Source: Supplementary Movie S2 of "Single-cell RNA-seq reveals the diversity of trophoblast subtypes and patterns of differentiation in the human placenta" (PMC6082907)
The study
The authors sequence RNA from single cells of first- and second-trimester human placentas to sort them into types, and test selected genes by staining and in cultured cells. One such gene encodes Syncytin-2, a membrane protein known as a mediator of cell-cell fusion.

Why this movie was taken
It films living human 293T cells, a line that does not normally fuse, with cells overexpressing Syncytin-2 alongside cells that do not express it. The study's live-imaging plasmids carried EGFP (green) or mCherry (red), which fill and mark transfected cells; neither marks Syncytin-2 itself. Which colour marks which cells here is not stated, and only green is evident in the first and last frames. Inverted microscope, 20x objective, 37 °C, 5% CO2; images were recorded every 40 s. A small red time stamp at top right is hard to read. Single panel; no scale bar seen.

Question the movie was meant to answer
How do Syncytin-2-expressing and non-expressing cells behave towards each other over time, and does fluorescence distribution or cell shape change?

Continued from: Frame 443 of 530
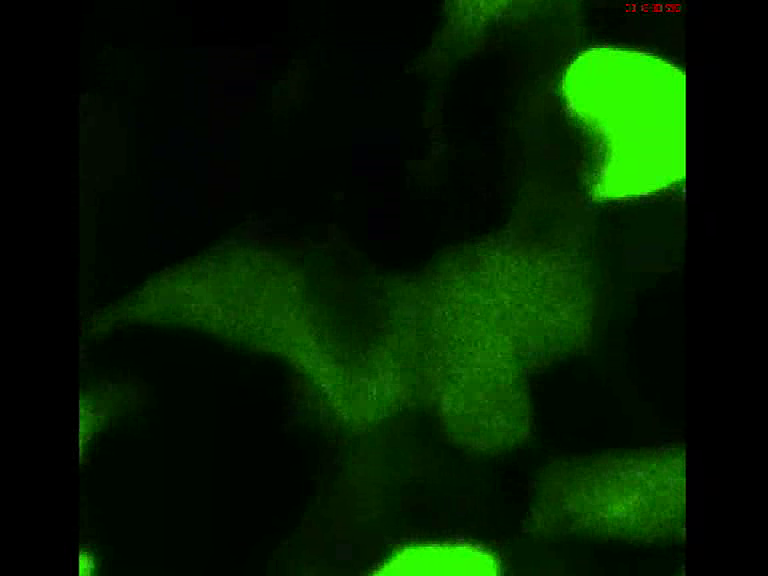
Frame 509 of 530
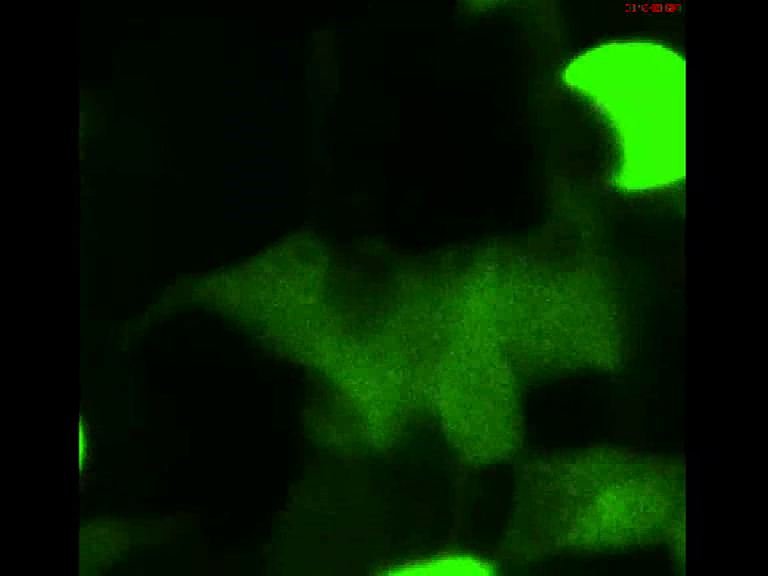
The mass and its partner are consolidating their link, the strongest structural support so far for a shared cytoplasm. Over about 29 minutes, similarly bright, EGFP-filled cytoplasm thickens the V-shaped band and rises into the pocket above it, reducing the wedge to a shallow, dim hollow. The partner's long anchoring process thins and retracts as its body draws toward the mass, consistent with contractile tension through the link. Overlapping layers could still imitate this, and a faint upper rim returns around the hollow, so a dim intervening cell or enclosed compartment is again possible. A small ring, probably a vacuole, appears in the partner's bulge, and a dimmer lobe emerges beside the V's tip, perhaps a thin lamella or another cell.

The mass pulls its outer corner into a point. The faint sheet narrows to a stalk, while the upper bright cell's flank hollows smoothly into a crescent, perhaps around an unlabelled or very dim cell. The elongated cell broadens toward the mass but remains across a dark gap, and neither intensely filled cell shows EGFP transfer.

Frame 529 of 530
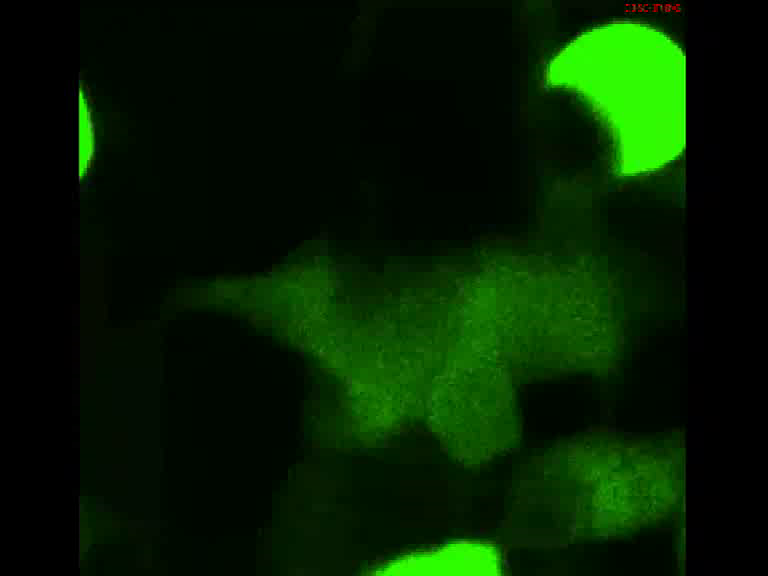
The mass and its partner end the movie joined by cytoplasm as bright as the partner itself. Over about ten minutes, EGFP-filled cytoplasm keeps rising into the hollow between them, and the hollow loses its faint upper rim, so an enclosed compartment again looks unlikely. The partner's far process shortens and straightens, consistent with continued contraction toward the mass. As the mass's lower bulb closes on the V-shaped band's tip, the bulb's curved edge stands out as a faint seam. This suggests that the bulb is an overlapping cell or fold; it does not cut the bright route between mass and partner above it, but it means the sheet need not be one cell throughout.

The elongated cell's end nearest the mass dims around a rounded, EGFP-poor area while signal concentrates farther away, probably through thinning or retraction. The upper bright cell curls more deeply around its dark neighbour, and the lower one becomes angular. Their steep EGFP edges persist, so no transfer from either has been visible throughout. Fusion between the mass and its partner is strongly supported, but Syncytin-2's role cannot be assigned from EGFP alone.

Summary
Syncytin-2, from other work, uses the receptor MFSD2A (PMC4246240) and drives the membranes of neighbouring cells together. Soluble EGFP then passes through an opened pore. Over about 3.9 hours by the movie's clock (530 file frames, in which about every third repeats, leaving images roughly 40 s apart), the weakly filled central mass constantly remodelled, while the intensely filled cells kept steep EGFP borders. From about 32 min (frame 73), an almost invisible neighbour gained EGFP for about six minutes, nearest end first, as the mass's upper body lost roughly a fifth of its signal. The two then converged, from a partner half as bright as the mass (frames 83–113) to near-equal levels by about 1 h 20 min (frame 185), although the visible bridge stayed thin and dim. They drew together between 1 h 51 min and 2 h 03 min (frames 255–281), when the bridge became nearly as bright as the cells, shared one smooth lower margin by 2 h 30 min (frame 343) and a broad V-shaped EGFP band by 3 h 14 min (frame 443). By 3 h 53 min (frame 529) the hollow between them had largely filled, with a faint seam around the mass's lower bulb. Contractile cortex and changing adhesions probably drove this reshaping. An apparent link to the elongated cell was lost by frame 213 without their EGFP levels converging.

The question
The movie answers much of it. EGFP redistribution is clear and fits fusion: simultaneous loss and gain, filling that starts nearest the donor, and later equalisation. The elongated cell shows neither the early step nor the convergence. Cell shape also changes: mass and partner go from separate bodies to one joined-looking, angular sheet. In the companion movie of Syncytin-2-expressing cells, EGFP likewise enters an mCherry-filled cell over about six minutes as its donor dims, which is what a real fusion looks like in this system. Thickness, focus and overlapping cells still limit the later brightness comparisons, and the seam means the sheet may include an overlapping cell. The intensely filled cells touch or approach neighbours without visible transfer, although saturation could hide a small loss. No mCherry signal is evident, and the frames do not identify which cells carry Syncytin-2. Fusion is therefore strongly supported, but its pairing of expressing with non-expressing cells rests on how the culture was prepared, and without a Syncytin-2-free control the protein's role cannot be assigned from this movie.

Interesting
First, the only cell seen to donate EGFP is dim; the brightest never visibly transfer it. Dim cells may be older syncytia with diluted EGFP, or bright cells may be refractory, for example if abundant Syncytin-2 blocks their own MFSD2A. This is speculative. Tagged Syncytin-2, surface MFSD2A staining and nuclear counts would test it.

Second, EGFP transfer precedes the broad bridge by about an hour and a half, and the broad V-shaped band by more than two and a half hours. In the companion movie, too, fused cells stay as two lobes with a narrow waist for well over two hours before rounding into one body. Pore opening and cortical merging may thus be separate steps, with actomyosin contraction pulling the partners together. I have good confidence in the order and low confidence in the mechanism. Photobleaching one partner would test continuity; a membrane marker would show the seam, and blebbistatin would test contraction.

Third, the upper bright cell hollows into a crescent around a dark body (frame 529). It may be wrapping an unlabelled cell, as in early cell engulfment, or simply being indented. The shape is clear, the cause uncertain. Confocal stacks with membrane and nuclear dyes would distinguish these.

